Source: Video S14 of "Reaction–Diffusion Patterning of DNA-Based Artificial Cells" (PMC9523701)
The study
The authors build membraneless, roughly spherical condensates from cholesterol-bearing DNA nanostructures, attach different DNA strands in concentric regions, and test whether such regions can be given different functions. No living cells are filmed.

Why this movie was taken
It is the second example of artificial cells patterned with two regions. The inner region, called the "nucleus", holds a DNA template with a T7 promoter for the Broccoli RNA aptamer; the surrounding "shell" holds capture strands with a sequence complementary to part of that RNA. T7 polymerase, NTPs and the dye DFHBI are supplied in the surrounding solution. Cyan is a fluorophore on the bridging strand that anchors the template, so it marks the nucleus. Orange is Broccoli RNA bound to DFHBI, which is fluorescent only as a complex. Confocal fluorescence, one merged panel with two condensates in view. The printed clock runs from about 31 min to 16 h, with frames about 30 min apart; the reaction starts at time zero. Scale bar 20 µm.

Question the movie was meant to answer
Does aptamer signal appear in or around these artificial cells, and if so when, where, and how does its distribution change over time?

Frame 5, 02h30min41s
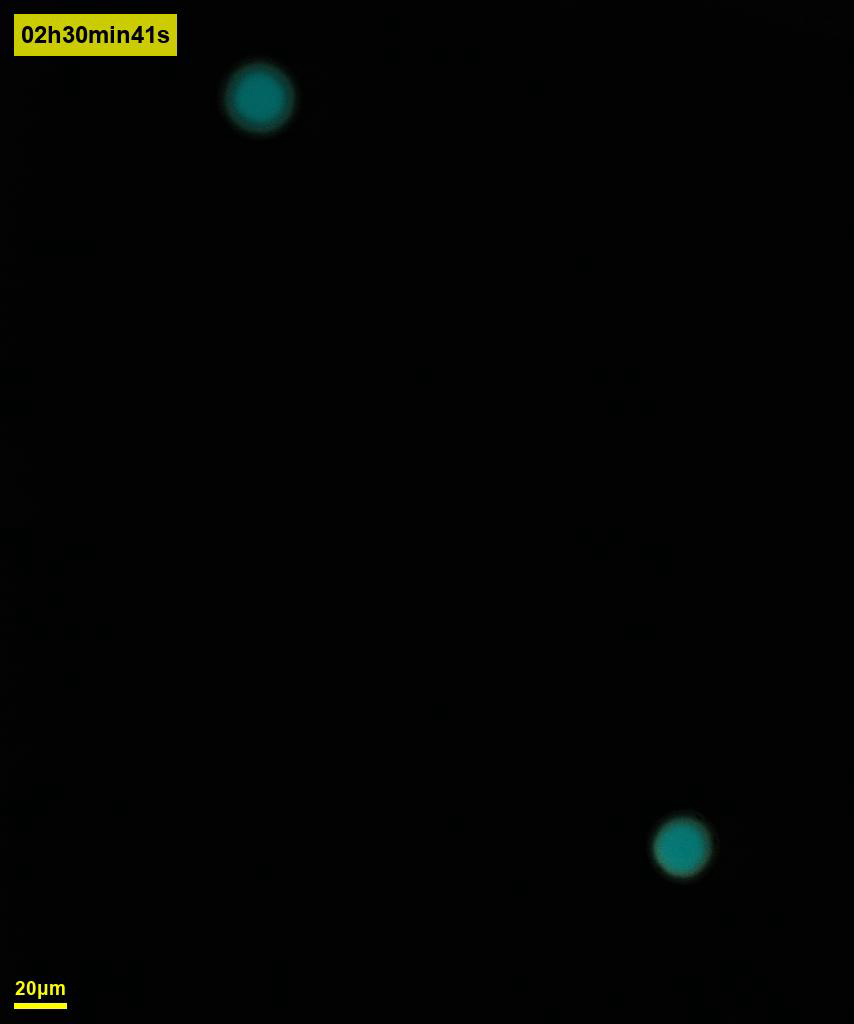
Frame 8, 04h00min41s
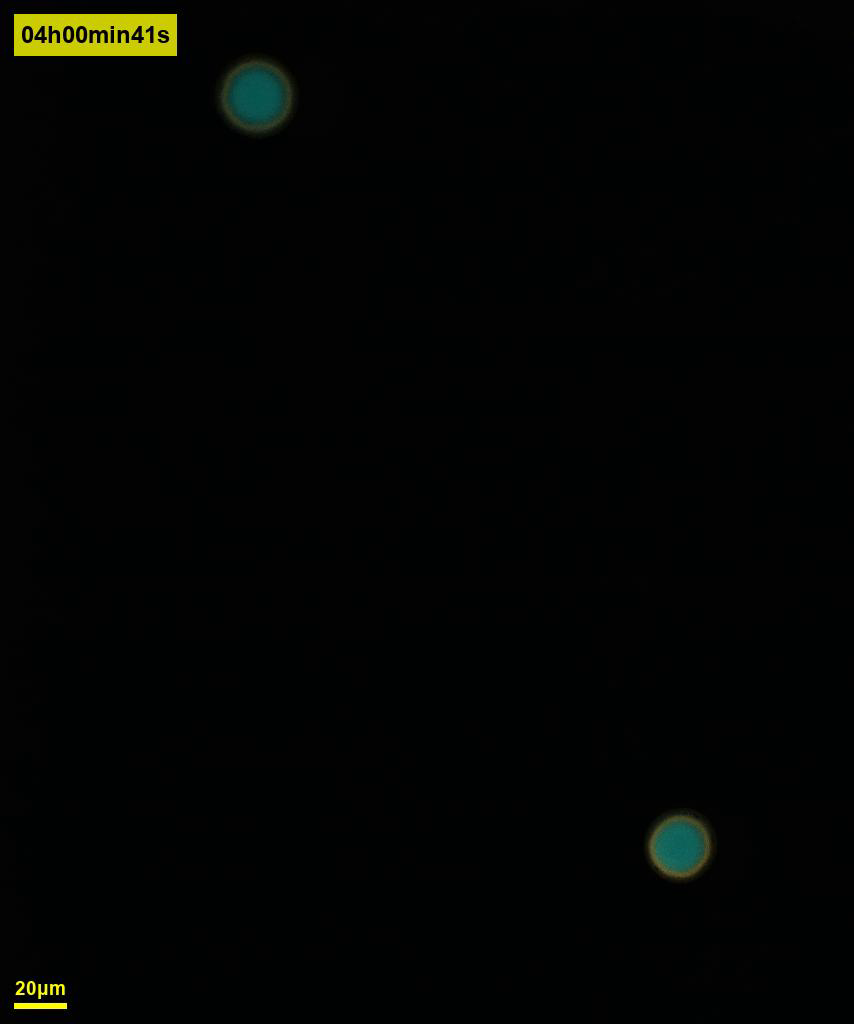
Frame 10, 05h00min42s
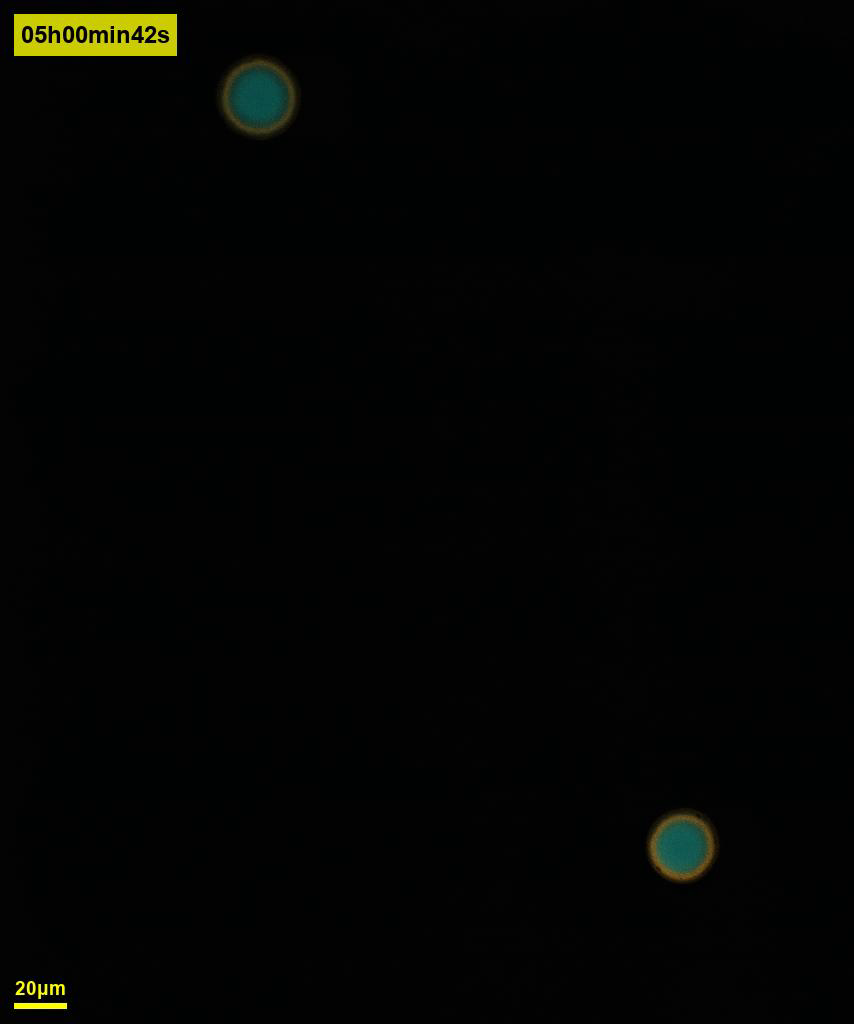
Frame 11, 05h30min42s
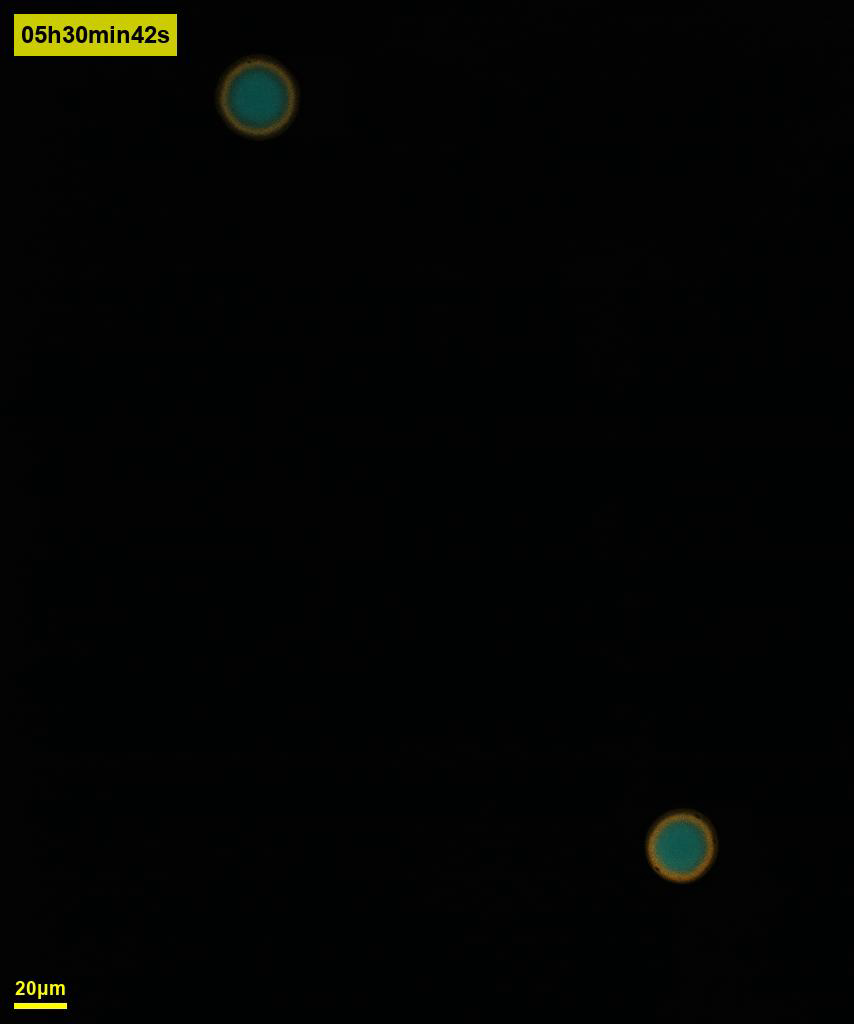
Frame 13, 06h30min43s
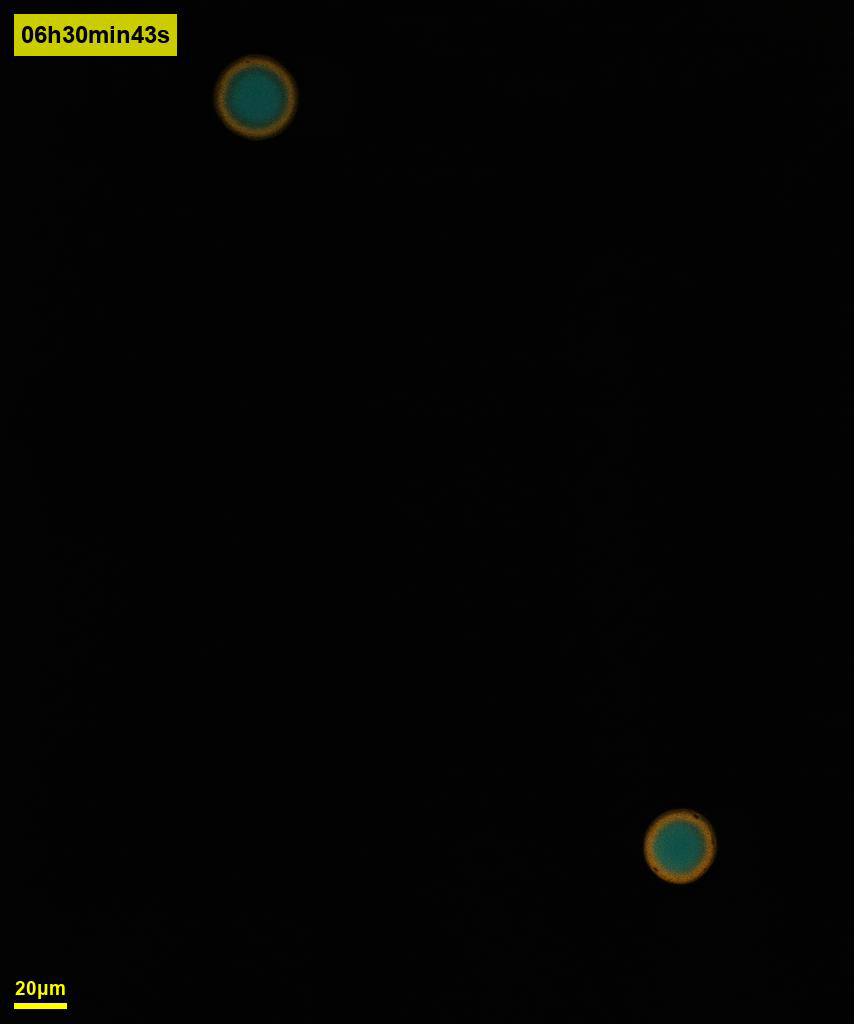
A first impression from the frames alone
Captured Broccoli RNA fills the shell from the nuclear side outward, in a fixed-size condensate. Seen: the aptamer ring starts at the nuclear margin. In the lower cell the inner zone levels off at about 5 h while the middle and outer zones keep rising, and the outer edge is filled by about 8 to 8.5 h. The upper cell does the same a little later. The lit edge moves only about 2 µm between 3 and 8 h. Known: free RNA should diffuse across a few micrometres of open network far faster than this. Inference: inner capture sites bind RNA first, and the front moves only as they saturate. Its slow advance would then report nuclear RNA output against capture capacity, making the shell a spatial record of cumulative transcription. An uneven capture-strand density or slow RNA mobility could also shape it.

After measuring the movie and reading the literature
RNA fills artificial-cell shell from inside outward
RNA made in the core of DNA-based artificial cells fills the surrounding shell slowly from inside to outside over several hours, as expected if each layer's binding sites must fill before RNA moves on; the source paper already shows the inside-out filling.

In these DNA condensates a transcription template sits in the core and RNA-capture strands in the shell. The first reader reported that Broccoli RNA fills the shell from the nuclear side outward. That is confirmed in 4 of 4 isolated cells I could measure: two in this movie and two in S13. A touching pair in S13 could not be centred and is not counted. In this movie the lit edge moves 2.2 and 2.0 µm between 3 and 8 h, then stops. Inner, middle and outer thirds reach half of their own plateau in that order in every cell, for example at 3.2, 4.2 and 5.5 h in the lower cell. Clipping and colour leak are absent. S15 is a crop of the upper cell, not a repeat.

The cause is only partly supported. The direct tests, varying or labelling capture strands in the shell or changing template in the nucleus, cannot be run from these files. Finite, irreversible capture fits better than linear retention in 2 of 2 cells of this movie (RMSE 2.24 vs 3.23 and 3.06 vs 5.28). The captured total rises almost linearly and stops once the shell is full in 4 of 4 cells.

Several results limit the claim. The fitted diffusion constant is about 100 times lower than the paper's value for a 40-nt strand, so slow RNA movement probably contributes, although it still allows crossing in about 12 minutes. Edge sharpening is partly arrival at the physical surface. Capture strands entered from outside, so a thinner inner density may exaggerate the order. The bright-field rim reads slightly smaller late, within what overlaid colour could cause, so fixed size is shown only to about 5-7% in one cell.

The observation is in the source paper. Its text states inside-out accumulation and an outward-propagating front; Fig. 4d plots it; Fig. S16 gives six more maps. Fig. S17 shows the order reverse with template in the bath, faster with more template. The supplement's model for patterning strands already uses irreversible binding to fixed sites. PMC7680656 describes binding-slowed transport in DNA-bearing gel.

What is left is small: a two-cell model comparison and a near-linear total. The 'record of transcription' idea is not calibrated: S13 and S14 cells of similar shell-to-nucleus volume ratio fill their outer third at 5.1-5.4 and 7.7 h, and per-cell output was not measured.

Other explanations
1) Slow RNA mobility with non-saturating retention (about 8%): fits worse in 2 of 2 cells. Slow mobility together with saturation is not excluded and the fit favours some (D about 0.012 µm2/s). 2) Uneven capture density (about 8% as the main cause): capture strands were introduced from outside (Fig. S15), so the inner margin may hold fewer sites and reach its own plateau sooner. This could exaggerate the normalised order. It does not explain why the absolute signal also appears first at the inner margin in both S14 cells (frames 3-9). 3) Swelling, drift or refocus (about 3%): no growth in bright field in the 1 cell with such data; the rim fit reads 42-43 px early and 40 px late, an apparent 5-7% decrease that may come from overlaid colour, so 'fixed size' is tested only to that level. 4) Supply entering from outside (about 1%): S17 gives outside-in when RNA is made in the bath. 5) Clipping or colour leak: rejected.

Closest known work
Nearest: PMC9523701 (source, opened): same experiment and same observation, plotted and controlled; its binding-front model is applied to inward patterning strands, not RNA. Left as new: only a model comparison for 2 cells and the near-linear captured total in 4 cells. PMC7680656 (opened, passages): polymerase entering a gel with immobilised DNA, transport slowed by binding, front analysed by Damkohler number; same kind of mechanism, but inward and a polymerase. PMC12423304 (opened, passages): transcription in a DNA protonucleus, RNA condenses in place and rises edge to centre; no capture shell. PMC7260366, PMC13045365, PMC9814597: search listing only.

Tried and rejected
Clipping and cyan leak (none). S15 as a repeat (same cell). Touching pair in S13 (centring failed, not counted). Linear-retention model (worse in 2 of 2). Edge sharpening as strong evidence (downgraded: confounded by the physical surface). Volume ratio as predictor of fill time (fails). First rim fit hit its search limit, rerun in a check. First view used a wrong crop, repeated in a check.

